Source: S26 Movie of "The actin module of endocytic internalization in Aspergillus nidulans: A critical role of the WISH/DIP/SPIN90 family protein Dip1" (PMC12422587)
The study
The authors tag F-actin reporters and endocytic proteins with fluorescent proteins, delete or inactivate individual genes, and film living hyphae (tubular cells that grow at their tips) to study how the actin cytoskeleton is organised and how it takes part in endocytosis.

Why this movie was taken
It is part of the analysis of a dip1Δ strain, which lacks Dip1, a WISH/DIP/SPIN90 family protein that can activate the Arp2/3 complex without a pre-existing actin filament. The cell expresses Lifeact-GFP, a peptide reporter that binds F-actin. Single panel, grey scale, apparently with inverted contrast (darker = more signal). The heading says "Dpn1-ablated", probably a slip for Dip1; the inner label reads "Lifeact in dip1 delta". The caption gives 1 frame per second; the printed clock (min:sec) runs from 00:00 to 09:57. Scale bar 5 µm. Whether this is one focal plane or a projection is not stated, and no structures are labelled. No wild-type cell is labelled for comparison.

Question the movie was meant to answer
How is F-actin distributed in a hypha lacking Dip1, what forms does it take, and how do these change over time?

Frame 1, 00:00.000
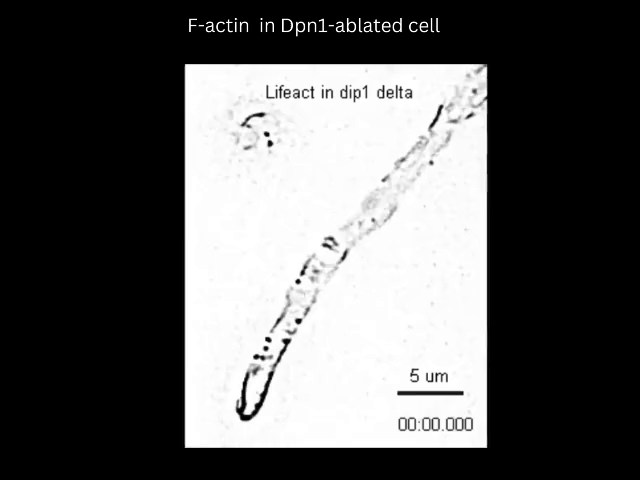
This is a tip-growing hypha of *A. nidulans*, with Lifeact-GFP marking its F-actin. Wild-type hyphae are known to divide actin between two machineries. The formin SepA nucleates linear cables that help deliver secretory vesicles to the apex. The Arp2/3 complex builds branched networks at endocytic patches, concentrated in a subapical collar where membrane is retrieved, which helps keep growth polarised. Arp2/3 usually branches from an existing filament, so a new patch needs a seed; in fission yeast, Dip1 supplies it by making Arp2/3 produce a linear filament. Deleting *dip1* tests whether this hypha can still start patches, and where its actin goes otherwise.

At the outset, the cell still polymerises actin and still polarises it toward the tip. However, F-actin lines the apical cortex as a thick, almost continuous sheath, running about 3–4 µm back along one flank and roughly twice that along the other. Discrete puncta, probably endocytic patches, are few and lie mainly behind the sheath; farther back are short cortical streaks and faint mesh. Formin-made bundles could form the sheath, with actin no longer consumed by Arp2/3, but crowded or fused patches could look similar. One frame cannot separate these: patches should appear and vanish, whereas bundles should persist or slide.

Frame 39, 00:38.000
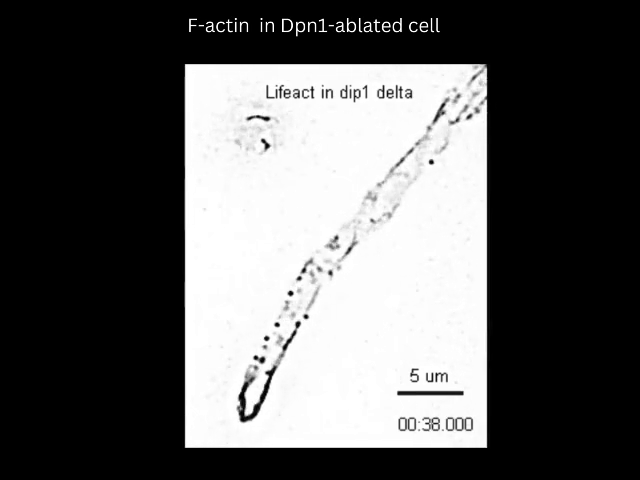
This hypha can still make patches without Dip1, but they turn over slowly. Along the subapical flanks, new Lifeact puncta are distinct by about 10 and 25 s, and another forms on the opposite flank by about 30 s. Several of the original ones stay in place for the full 38 s, while one a little behind the sheath fades only at the end. In a wild-type hypha of the same study, most Lifeact patches last only about 8–15 s, so these are long-lived. In fission yeast lacking Dip1, new patches start about four times less often (PMC7707826) and actin patches last longer (PMC13715591), because Arp2/3 must wait for a filament to branch from. However, another *dip1Δ* hypha in the study turns most patches over in about 10–20 s, so part of the slowness may belong to this cell. Here a flank streak gives way to a punctum by about 10–15 s, so cortical filaments may be supplying that seed, though this is a guess.

Meanwhile the apical sheath persists and the tip does not detectably advance. That favours stable bundles over crowded patches. Farther back, short streaks give way to a long, thin cortical line, probably an elongating or joining cable.

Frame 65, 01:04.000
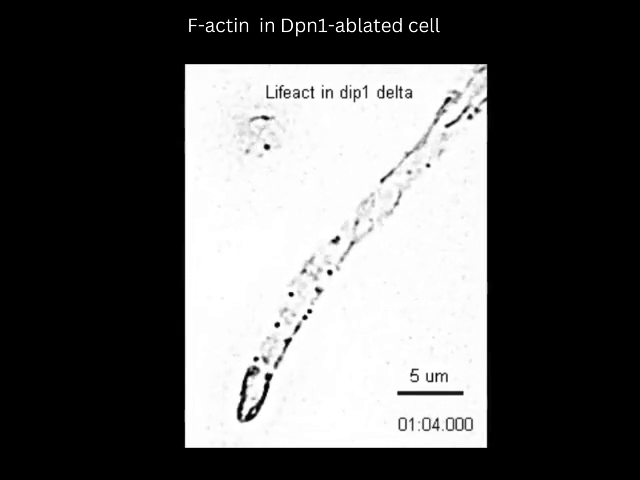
The sheath now separates into two actin populations with different stability. The apical cap persists around a tip that still does not detectably advance, but its longer flank extension comes away. The link thins, a gap opens by about 51 s, and by 64 s the detached bundle has broken into short, beaded segments. Cofilin-type severing or local filament loss could do this, though a bundle leaving focus could also look broken. This qualifies my earlier reading: only the cap behaves as a stable structure.

Just behind it, a thin cortical streak disappears by 51 s as a punctum appears near its forward end, and another spot strengthens near its rear by 60–64 s. This repeats the earlier streak-to-punctum sequence and fits cable remnants seeding Arp2/3 patches without Dip1, but proximity does not prove it. Patch turnover remains uneven: on the opposite flank, two puncta near the cap fade gradually while at least three remain in place throughout these 26 s.

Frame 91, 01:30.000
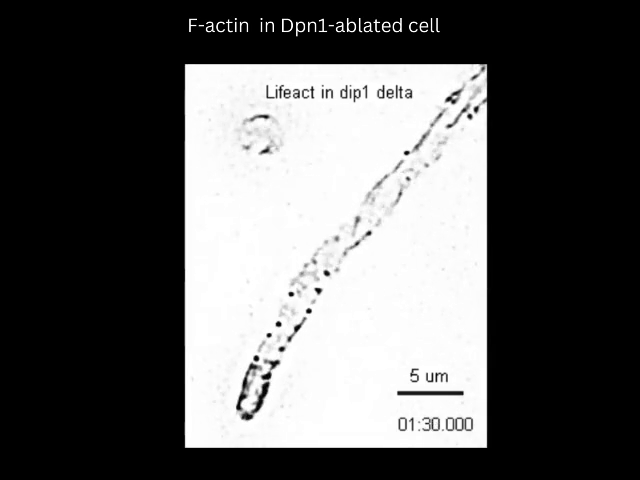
The apical cap stays in place but remodels internally, so my earlier description of it as a stable structure holds only for its position. At 64 s it is a smooth sheath. Fine strands then appear inside it, and by 90 s its flanks are beaded and one has a gap. Spots at its base form a transverse row by 78 s and a bar by 82 s, perhaps by filaments bridging or bundling them. Shifts in focus could contribute. The tip still does not measurably advance.

Patch turnover remains uneven. On the flank opposite the detached bundle, three puncta persist for all 26 s and a new one builds up from about 78 s. On the bundle's side, the beaded actin briefly re-forms a streak, whose forward end separates as a punctum by 90 s. This resembles the earlier streak-to-punctum sequences, though simple bundle fragmentation would look the same. Not every patch lingers: a subapical cluster splits into two spots and largely fades by 81 s.

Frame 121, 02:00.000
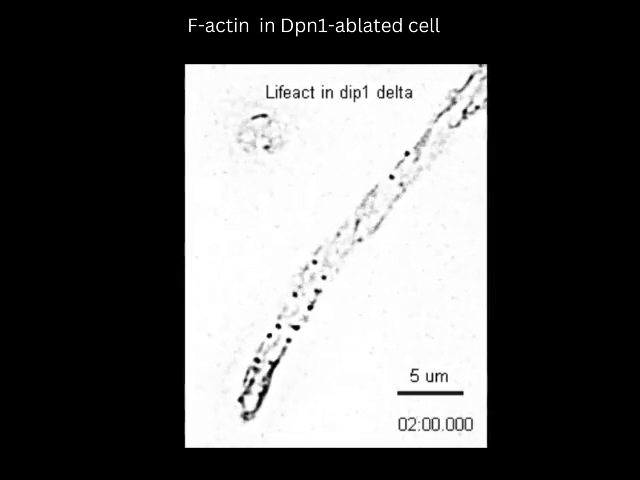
Patches in this hypha form but are very slow to finish. All four puncta on the flank opposite the earlier detached bundle persist through these 30 s. One has been there since the start and two others for about 100–115 s, several times the 8–15 s typical of a wild-type hypha in this study; only the one that appeared at about 76–78 s is younger. That strengthens the case for slow turnover, perhaps reflecting late or weak branching, or stalled internalisation. Not all stall: on the other flank, a punctum near the cap fades between about 100 and 115 s.

Just behind it, the cortical streak breaks up: a punctum separates at its forward end by 95 s and the rest condenses into a wedge-shaped spot by 105 s, and both last to 120 s. Farther back, another punctum emerges along a cortical cable at about 105–110 s as that cable becomes discontinuous. These repeats fit cable-derived seeding, though condensing bundle fragments remain possible.

The cap becomes lopsided. On one flank its actin fragments and its front slides back from the apex by about 0.7 µm, suggesting rearward flow of bundles. The other flank, by 115–120 s, merges with the former basal bar into a continuous bundle extending rearward. So the lost flank extension can partly rebuild, while the tip still shows no measurable growth.

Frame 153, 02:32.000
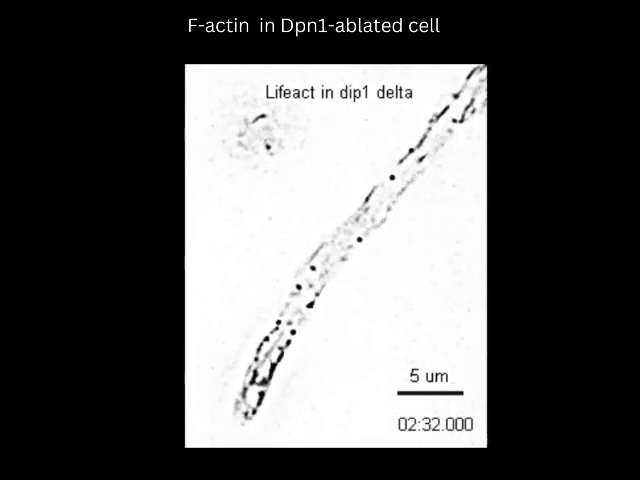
Actin shifts toward bundles on the flank that had fragmented. From about 136 s, segments fill in between its puncta, and by 152 s a beaded bundle links the cap to patches several micrometres back, while a fine internal strand runs alongside. The extreme apex loses much of its actin and a transverse bar re-forms behind it. On this flank the cap's segments keep sliding rearward, by about 1 µm over the interval (roughly 0.03 µm/s), so part of the apical loss is probably transport of formin-made bundles away from the tip, with assembly or bundling of cables behind. A focus shift could also contribute. The tip does not measurably advance.

Patch behaviour remains mixed. Farther back, one punctum elongates by 131 s, becomes a doublet, then leaves only the rear spot by 141 s, about 0.6 µm away. That suggests handover to a neighbouring patch, or a split and slide, so some apparently persistent puncta could be unresolved replacements. Another subapical punctum fades by about 145 s, having occupied its site for nearly two minutes, whereas one in midhypha strengthens and remains after its adjoining cable fades, again compatible with cable-derived seeding.

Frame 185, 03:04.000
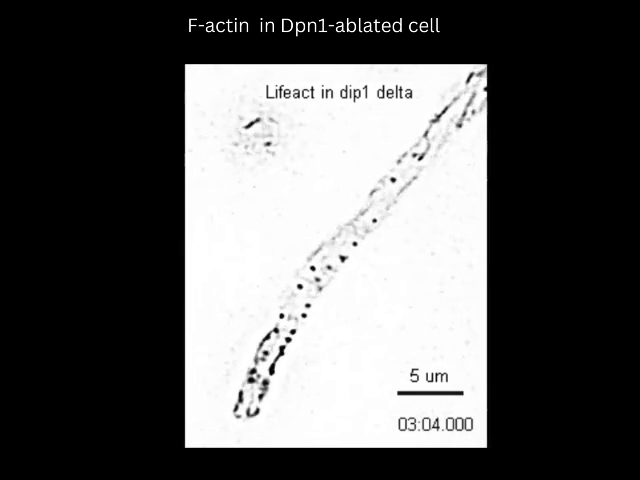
The balance shifts back toward patches, and more form than finish. On the flank that carried the wedge-shaped spot, that wedge has rounded into a punctum and persists. A second wedge-shaped spot farther back, at a site occupied by a punctum since about 50 s, divides by 157 s into two puncta, which separate to about 0.8 µm and both last to 184 s. So it was probably two unresolved patches or a bundle fragment seeding a second. A new patch arises farther back by about 160 s and another by about 173 s, neither from an obvious cable, so visible cable breakup is not the only route. Meanwhile two subapical puncta on the opposite flank hold position for all 32 s, one now about 60 s old and the other about 100 s, again showing slow turnover.

The cap redistributes rather than disassembles. One flank's beaded actin becomes a smooth arc by 168 s, while the other thickens, then loses its link to the front by about 179 s. The fine internal strand gives way to spots and the transverse bar opens, consistent with severing or bundle condensation. Actin returns to the apex by 163 s, showing that its loss was reversible or partly focal, yet the tip still does not measurably advance.

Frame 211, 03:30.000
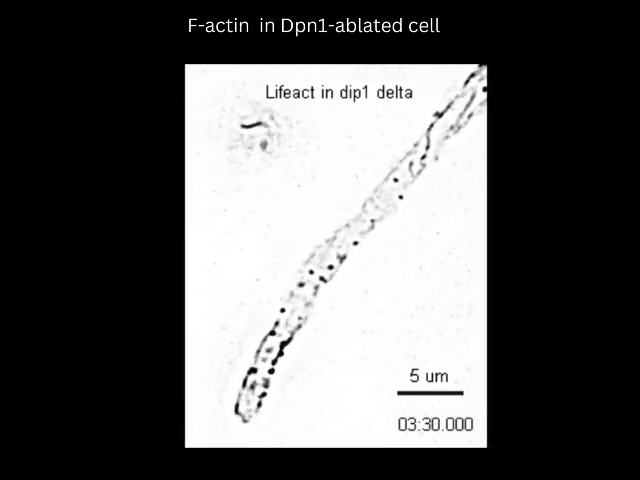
Patches lacking Dip1 here finish late rather than never. The two puncta that arose when the second wedge divided fade in turn, the rear by about 202 s and the front dimming from about 206 s, after 45–50 s as separate spots at a site occupied for some 150 s. This supports delayed completion, though fading alone does not show successful internalisation. On the opposite flank, two subapical puncta persist throughout, one for about 85 s and the other for about 120 s. New patches still start: one builds up in midhypha by 210 s without an obvious cable beforehand.

Meanwhile, patches and bundles interconvert in both directions. Behind the cap on the wedge's flank, the bundle's front end separates into a punctum by 197 s, while puncta at its rear merge into a bundle with a thin rearward extension. Bundling or new filament growth between patches could do this. At the cap, short bundle segments on both flanks slide back from the apex by about 0.5–1 µm, consistent with actin assembled at the tip moving rearward; one flank then consolidates into a nearly continuous arc while the other breaks into a row of spots. Farther back, cable segments join into a longer cable crossing the hypha. The tip still shows no clear advance.

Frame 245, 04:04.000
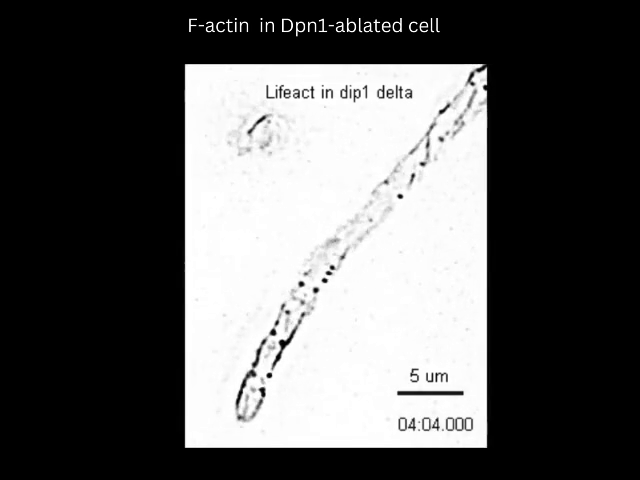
The F-actin returns to a sheath-like state near the tip. By about 233 s, segments join the puncta behind the cap on the flank opposite the former wedge, and by 244 s a beaded bundle reaches about 5 µm back from the cap. The cap's own row of spots consolidates into a nearly closed outline with fine internal strands. The opening sheath was therefore probably a recurrent arrangement of cables or bundles, rather than a fixed structure. The tip still shows no clear advance.

Slow patches do finish. Two midhypha puncta fade by about 225–228 s, but each had held its site for some 110–125 s, so they are not quick exceptions. Another midhypha punctum and one subapical punctum persist for all 34 s. On the wedge's flank, one spot resolves into a close pair by about 222 s, and a new punctum arises at about 227–233 s, completing a row of four. This could be local seeding by neighbouring patch filaments, or separation of unresolved patches. Uneven access to seed filaments might explain when each patch starts, but that remains a guess.

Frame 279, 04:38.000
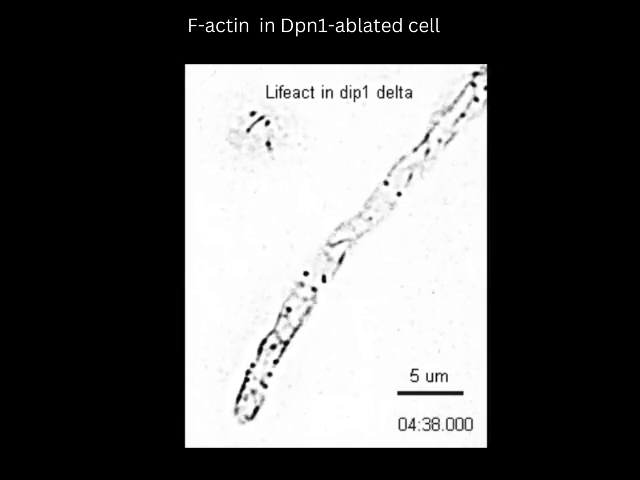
The bundles rebuilt over the previous interval now partly give way to patches. On the former wedge's flank, the bundle behind the cap sheds separate puncta at its front by 261 s, as an inward strand growing from it by 250 s condenses into a free punctum by 272 s. Bundle-derived filaments could be seeding Arp2/3, or the bundle may simply be fragmenting. The opposite bundle also beads at its front by 278 s, and the cap breaks into arcs and internal spots without clear tip advance.

Completion remains uneven. The row of four shrinks to one round punctum and one elongated spot by 278 s, through fading or merging. Across the hypha, one patch strengthens by 250 s and persists, outlasting its forward neighbour, which fades only at the end. A midhypha punctum lasts all 34 s, and a new one forms opposite it by about 250–255 s. Cable assembly continues meanwhile: a clear strand emerges from faint mesh in midhypha by 261 s and lengthens, so actin is not simply shifting wholesale into patches.

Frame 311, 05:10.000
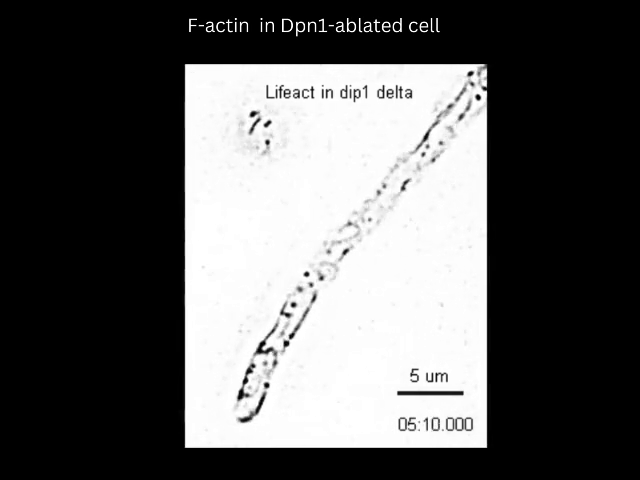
The balance swings back toward bundles, and some spots join them. The free punctum behind the cap stays round until about 289 s, becomes a doublet by 294 s and then a bar. By 310 s this is a wavy strand joined to the bundle on the flank opposite the former wedge. My earlier reading of it as an Arp2/3 patch seeded from a bundle is therefore weaker; it may have been a knot of bundled filaments. On the wedge's flank, beaded actin consolidates into a nearly continuous line about 4 µm long, and far back cortical segments join into a longer one. Formin elongation or crosslinking could do either.

Patch completion remains slow. Of the two midhypha puncta facing each other, the older, about 100 s old, shifts rearward from about 295 s and merges with a short streak beside it by about 306 s, as if picked up by a cable. The other dims from about 300 s but is still detectable at 310 s, after at least 70 s. A subapical patch has persisted since about 250 s. One cap flank becomes a smooth apical arc, again without measurable tip advance.

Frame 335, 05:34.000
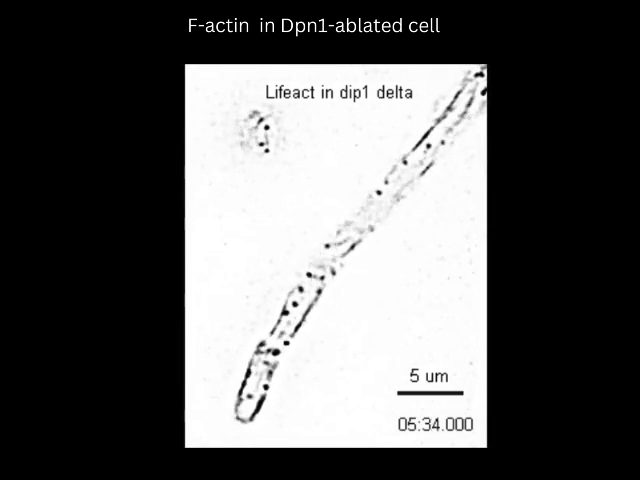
Bundles keep forming, while several patches start or sharpen beside them and few finish. At the base of the cap, the wavy strand straightens into a bar across much of the hypha by 322 s. Actin then concentrates at its end nearer the former wedge's flank, making a large round spot by 331–334 s. So this actin passes from spot to strand and back to spot, which fits either bundle compaction or Arp2/3 branching on bundled filaments; Lifeact labels both.

On the opposite flank behind the cap, a hooked streak rounds into a punctum by 314 s. It and its neighbour last to 334 s, and another strengthens behind them. A midhypha punctum builds up by about 326 s, and another sharpens at the end of a faint strand by 330 s, again compatible with cable-derived seeding.

Meanwhile a midhypha spot extends into a cable several micrometres long. One cap flank consolidates from beads into a bundle as the apical arc thins, yet the tip still does not measurably advance.

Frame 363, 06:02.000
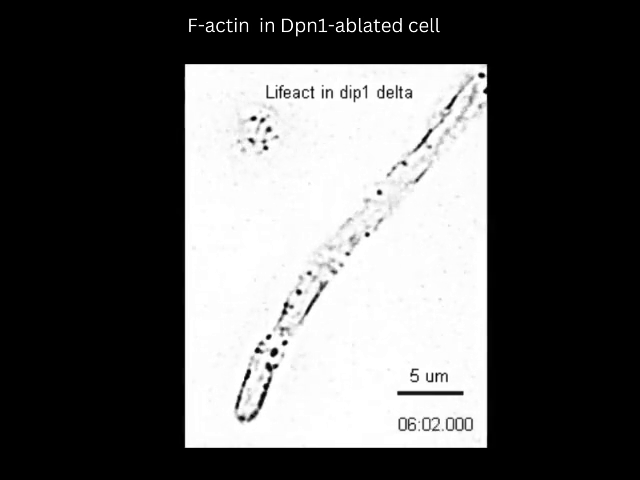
The hypha again packs linear actin into dense bodies at the base of the cap, while a bundle behind them slides away. A branched, Y-shaped strand appears just ahead of the large round spot at 339–344 s, condenses by 348 s and is a second large spot by 357 s. The first spot holds position for all 28 s, and a smaller punctum behind it persists too. Repeated compaction favours bundle collapse, perhaps by crosslinking, but Arp2/3 branching on those filaments could also build such spots. The bar to the opposite flank breaks into separate puncta by 362 s. On the former wedge's flank, both ends of the long subapical bundle shift rearward by about 1–2 µm, opening a gap behind the dense bodies. Such movement is expected of a detached cable carried back from the tip, with some loss at its front.

Patch lifetimes still vary. The midhypha punctum that sharpened on a faint strand has largely faded by about 340 s, so association with a cable does not ensure persistence. Another midhypha patch lasts throughout, and a new one is distinct by 353 s. A subapical punctum on the opposite flank fades only near the end, about two minutes after it formed.

At the cap, a flank punctum joins neighbouring segments in a beaded bundle, again without measurable tip advance.

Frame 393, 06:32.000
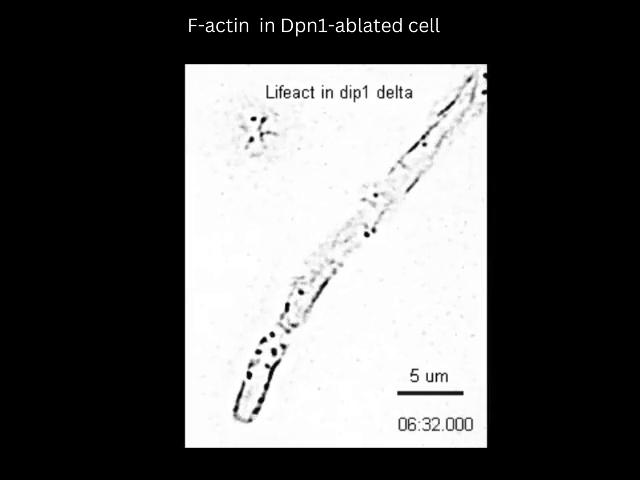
The compacted actin at the base of the cap now partly reopens into bundles. The second large spot stretches toward the former wedge's flank by about 372 s and shrinks as that flank's beads join into a nearly continuous bundle, whose rear reaches about 2 µm farther back by 392 s. This suggests reversible bundle compaction more than a patch finishing, although the material cannot be tracked directly. The first large spot outlasts it, having persisted for about 60 s. Just behind the cap, a faint transverse bar condenses into a dense spot by 372 s, then loosens into short strands by 387 s, another reversible cycle.

On the opposite flank, a punctum extends into a streak by 377 s and resolves into two by 387 s, either by bundle fragmentation or local seeding; the rear one then starts moving rearward while the front one stays. One midhypha patch persists throughout and gains a close neighbour from 372 s, which lies at the end of a faint strand by 392 s and is compatible with filament-dependent seeding. Behind them a short cable shifts about 1 µm toward the tip, so cables here move in both directions. The apical arc thins, again without measurable tip advance.

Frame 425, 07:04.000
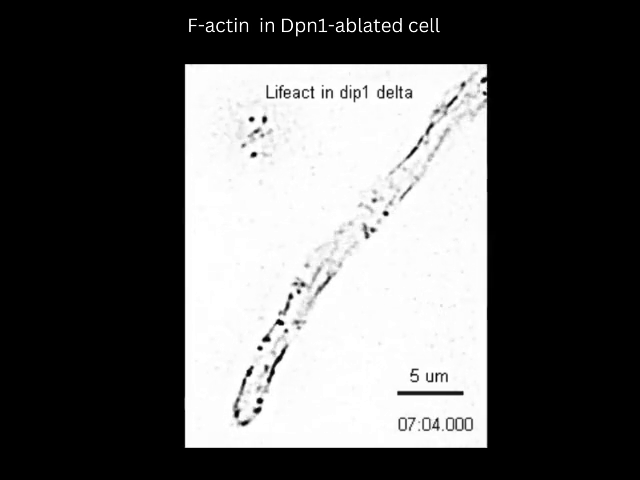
Actin in the subapex now loses its compact bodies while linear actin builds along both flanks and moves rearward. The first large spot at the base of the cap shrinks from about 404 s and is gone by roughly 419 s, after some 80 s. It dwindles in place without opening into a strand, so unlike its neighbour it could be a long-delayed patch finishing; slow loss of a compacted bundle would look similar.

On the former wedge's flank, the bundle's front thins and detaches by about 409 s and its rear shifts back by almost 1 µm. Two puncta left at the cap last to 424 s. Severing followed by rearward flow could cause this. On the opposite flank, the moving punctum advances about 1 µm rearward, to its neighbours, and thin strands join several of these foci by 419–424 s, making a beaded chain, perhaps by formin-driven elongation or bundling.

In midhypha, the long-lived patch becomes an irregular cluster. From about 412 s a punctum leaves it and moves nearly 2 µm rearward by 424 s, stopping near the forward end of a cable. At about 0.15 µm/s this is several times faster than the drifting bundles, so it may be carried along a cable or be an internalised patch. The tip still does not measurably advance.

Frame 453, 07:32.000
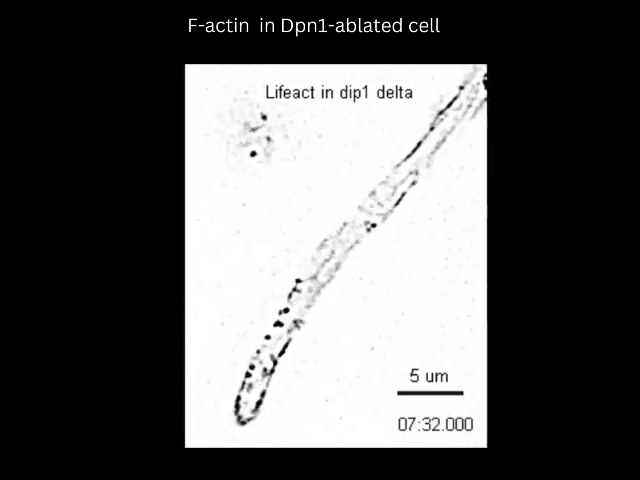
Linear actin on the flank opposite the former wedge now resolves into patch-like puncta. The thin links between beads fade by about 439 s, and a wedge-shaped cluster separates into a short bar that stays and a round spot that continues rearward by about 1 µm; most of these foci persist to 452 s. The steady pace of this spot, about 0.03 µm/s, resembles that of the sliding bundles, so it is probably attached to actin flowing back from the tip. At the rear of this row, small spots join into a roughly 1 µm transverse bar by 434 s, whose inner part fades by 448 s, leaving a punctum at the cortex.

At the base of the cap, actin repeats its compaction cycle: a dense body forms at the front of the other flank's bundle by 439 s and loosens by 452 s, which favours reversible bundling over patch completion. Ahead of it, the two isolated cap puncta give way to a beaded line, partly rebuilding the sheath without measurable tip advance.

In midhypha, the punctum that had travelled rearward waits until about 440 s and then returns more than 1 µm toward the tip, reaching the remaining cluster by 450–452 s, as the cable behind it extends forward. Patch-like actin can therefore reverse direction along the same flank.

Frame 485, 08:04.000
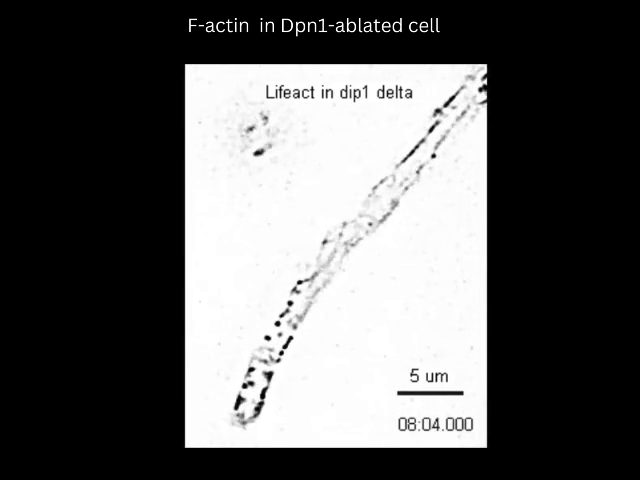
The hypha rebuilds linear actin around the cap while the patch-like foci opposite mostly stay put. On the former wedge's flank, the dense body at the base of the cap re-forms by 463 s. It then merges with the cap's beaded line into a thick, almost continuous bundle by 479–484 s. The rear bundle is cut off by about 468 s and sheds puncta at its front, consistent with severing. A thin strand crosses the hypha in the gap by 479 s, then loosens into mesh by 484 s.

On the opposite flank, at least four foci last all 32 s, supporting slow turnover. The moving one drifts a further 0.6 µm rearward while its neighbours hold, and has now covered about 3 µm since 385 s, so it probably rides on a cable rather than remaining at a fixed endocytic site. A cable strengthens behind the rearmost focus without displacing it.

The long-lived midhypha cluster dwindles to a faint spot, suggesting late disassembly, as a new punctum appears farther back by 479 s. The apical arc becomes diffuse, possibly through focus, without clear tip advance.

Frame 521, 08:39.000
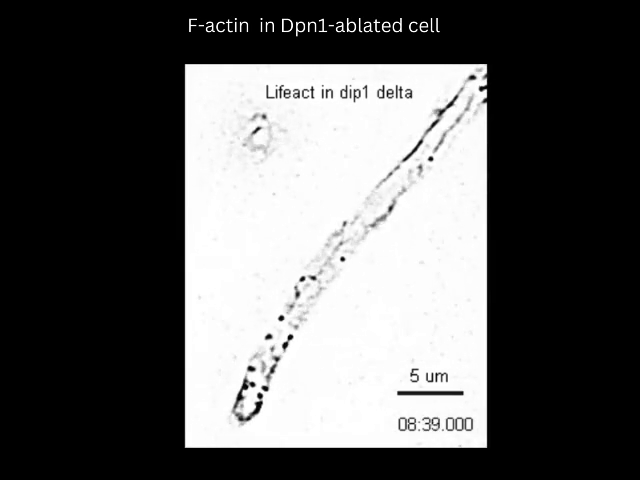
The hypha swaps actin forms along its flanks: the cap bundle breaks into foci, while cables and an apical arc reassemble elsewhere. On the former wedge's flank, the dense basal body loosens by about 496–501 s and the bundle ahead of it resolves into separate puncta that last to 519 s. Severing or condensation fits this better than new patches starting. A continuous apical arc returns by 519 s without clear tip advance.

On the opposite flank, a thin link between two foci appears by 501 s and is gone by 519 s. The rear focus drifts about 0.8 µm rearward and its forward partner about half that, while the one nearest the cap holds. Such movement supports attachment to cables for some foci. Behind them, a curved strand forms by 501–507 s and ends as a pair of linked puncta, again compatible with filament seeding or bundle condensation.

A midhypha patch appears by 507 s without an obvious cable and persists, so Dip1-independent initiation continues. Farther back, cable segments join into a line roughly 8 µm long.

